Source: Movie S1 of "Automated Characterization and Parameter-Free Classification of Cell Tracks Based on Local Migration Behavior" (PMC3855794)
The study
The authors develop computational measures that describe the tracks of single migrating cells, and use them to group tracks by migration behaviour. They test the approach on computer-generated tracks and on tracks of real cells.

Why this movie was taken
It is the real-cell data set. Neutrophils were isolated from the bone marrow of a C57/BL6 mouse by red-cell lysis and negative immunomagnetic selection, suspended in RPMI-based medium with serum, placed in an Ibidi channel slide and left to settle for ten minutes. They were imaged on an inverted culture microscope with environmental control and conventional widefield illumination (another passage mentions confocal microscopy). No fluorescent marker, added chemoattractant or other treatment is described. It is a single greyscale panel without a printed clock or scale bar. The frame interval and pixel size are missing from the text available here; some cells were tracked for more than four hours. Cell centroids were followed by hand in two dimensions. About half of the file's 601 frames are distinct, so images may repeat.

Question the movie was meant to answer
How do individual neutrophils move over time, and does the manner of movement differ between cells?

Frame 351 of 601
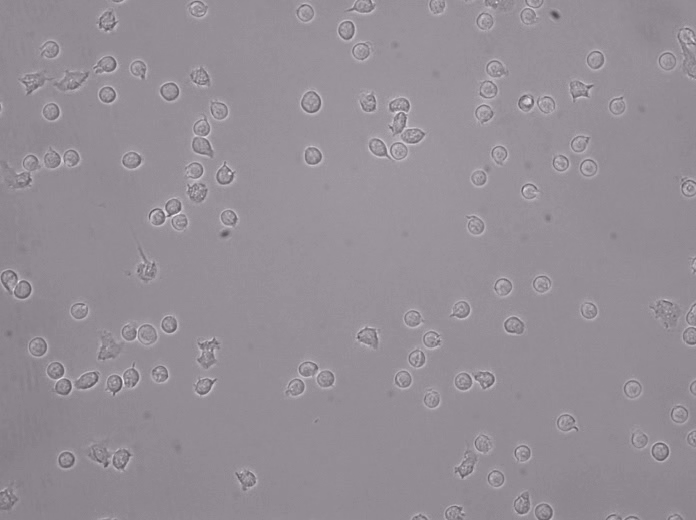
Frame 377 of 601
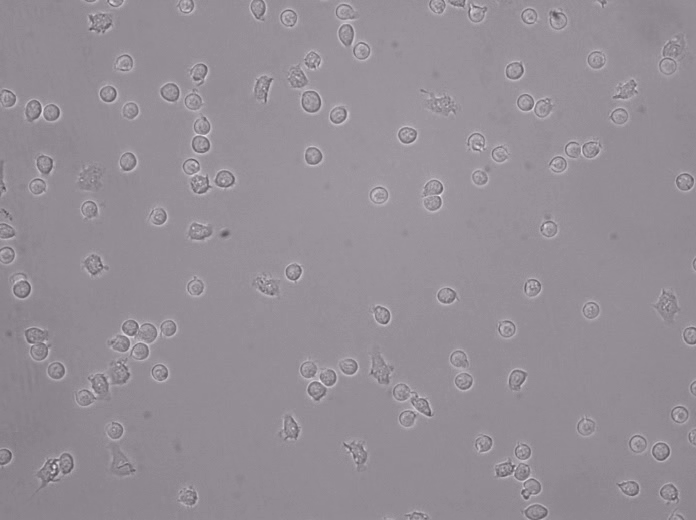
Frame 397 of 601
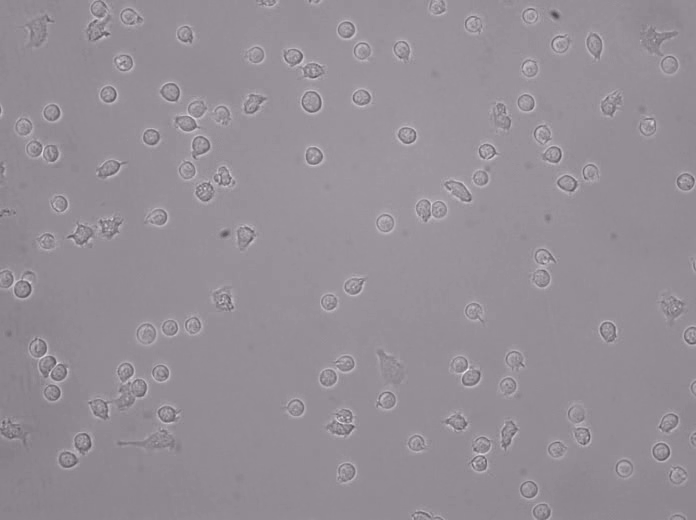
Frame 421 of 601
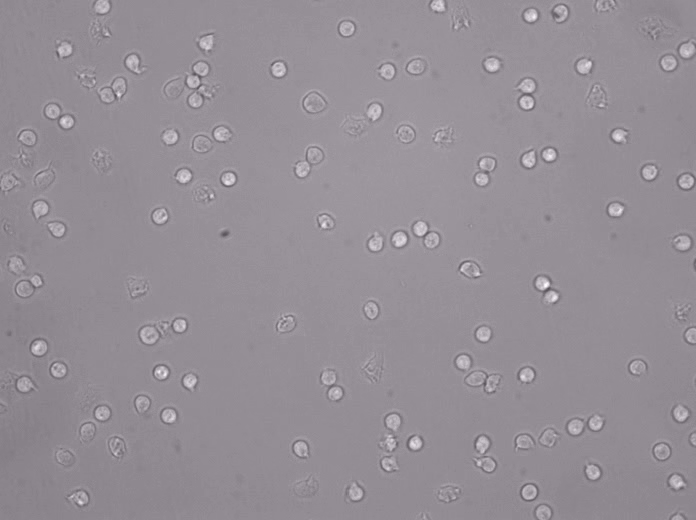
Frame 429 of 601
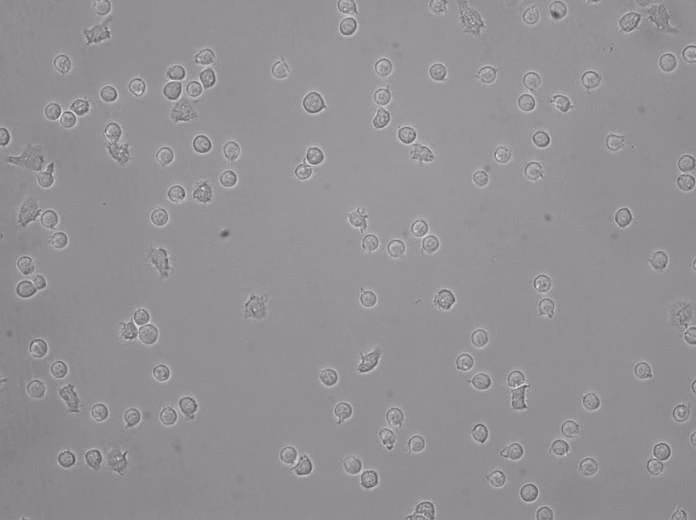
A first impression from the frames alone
Strong whole-surface blebbing occurs in isolated episodes and reverses. Three cells in different places become refractile or break into many rounded lobes and then regain an ordinary outline. At frame 412 one looks like a rosette of lobes. All three noted episodes fall in the second half, when activity is high, and neighbours are unaffected. Blebbing is often read as early death, so reversible episodes would distort a label-free viability or behaviour score. The cell that blebs at 412 may be the ragged one that overlapped a round neighbour at 395-397, which would suggest a contact or detachment trigger, but that identity is uncertain. Blebs are known to be driven by actomyosin pressure.

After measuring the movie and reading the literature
Blebbing neutrophils smooth over, then stay inert
Seven neutrophils bubbled all over their surface and then became smooth again, but none of the seven was seen to crawl afterwards for as long as it could be followed, so this looks like ordinary cell death more than recovery, although no death marker was used.

The test that would settle this, a death marker, cannot be run on an unlabelled movie. What can be asked is what a neutrophil does after it has blebbed. The first reader saw three cells break into lobes and regain an ordinary outline. That much is right; recovery of function is not seen.

The upper-right cell crawls with a tail at 315-319, becomes condensed and bright, throws out lobes and is smooth by about 359. The lower-centre cell is a rosette at about 405-419 and smooth by the late 430s. The lower-right cell does the same at about 491-521. Four further cells were found, starting near 299, 321, 353 and 387.

All seven became smooth and round, and none of the seven was seen to crawl again. Five were followed to the end of the movie, one until it neared the lower edge, and one without ambiguity to about 511. Four were spread or crawling beforehand, so their loss of motility is seen; one was already round and still. Some later turned pale or granular. Patch similarity rose from 0.41-0.57 before (three cells measured) and 0.31-0.50 during (six cells) to 0.91-0.99 in windows chosen afterwards (seven cells).

One result cuts against reading stillness as death. Early in the movie 20 of 81 detections were just as unchanging, and by frame 541 only 3 of 82 were, so stillness in this culture may be temporary. Two post-bleb cells also shifted, as unchanging discs; passive movement is inferred. Death therefore rests on sequence, later appearance and duration together. I put death of some kind at about 0.83 and apoptosis at about 0.72.

The cause is untested. Four of seven cells touched a neighbour near onset and a fifth had one close by, while two had none in the viewed images; without a background rate, contact is neither shown nor ruled out as a contributor. The searches were weak, so I claim neither rate nor completeness.

The source text searched reports centroids only; Fig. 11 and Table S1 show nothing of cell shape, and other track figures were not opened. Blebbing that begins and ceases in dying monocytes is known (PMC4490561); stem cells that bleb harmlessly later attach and spread (PMC6414319), which these seven were not seen to do. What is left is a modest caution: a smooth outline after blebbing is not evidence of survival.

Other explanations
1. Reversible blebbing with return to normal behaviour: smoothing supports it; 0 of 7 resumed crawling. ~0.05.
2. Viable but long-quiescent: not excluded; supported by the many still cells early in the movie and fewer later; against it, paling/granularity and stillness for 80-120 images in five cells. ~0.12.
3. Non-apoptotic death (NETosis, pyroptosis, necrosis): pale late discs could fit; the multi-lobed stage fits apoptosis better (background knowledge). ~0.11 (inside the death share).
4. Phototoxicity as trigger: untested, no unlit field.
5. Contact or detachment trigger: B, C, E and F touched a neighbour shortly before or at onset and D had one close by; A and G had none in the viewed images before onset. So contact was not needed in 2 of 7; whether it raises the chance is untested because no background contact rate was measured.
6. Overlap, debris, focus: rejected by continuous sequences.

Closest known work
Nearest opened: PMC4490561 (passages), time-lapse of dying monocytes and THP-1 cells, including spontaneous apoptosis without serum: blebbing begins and then ceases. Same: blebbing as a phase in a dying leukocyte. Different: monocytes, beaded protrusions, apoptosis assays.
PMC6414319 (opened, passages): dynamic versus apoptotic blebbing in stem cells; non-lethal blebbers later attach and spread. Different cell; our cells were not seen to spread again, and bleb rates are not resolvable here.
Abstracts only: PMC3261871 (spontaneous neutrophil apoptosis), PMC8087448 (ROCK1 in apoptotic blebbing), PMC6805013 and PMC12140350 (non-lethal bleb-based neutrophil migration under confinement).
Left as new: only the per-cell account of seven mouse neutrophils in this movie.

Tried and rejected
Texture-energy ranking was dominated by contact halos and refractile cells but pointed to A and C. Rosette classifier: best frame of each held-out episode outranked by 6 to 257 negatives, so weak; it still surfaced G. The second version matched only 22 positive detections and showed no further rosette by eye. No rate, late onset or completeness is therefore claimed, and a reversible case could have been missed. Granular or bright crawling cells kept moving but were not multi-lobed rosettes. A refractile cell at frame 3 (400,387) changes shape and probably moves later, so brightness alone is not death. Segmentation tracking merged touching cells. A check gave no output; a check failed at the edge and was redone as 36. My first submission wrongly used an F 'pre' value from another cell, understated contacts, and followed G too far; corrected here.

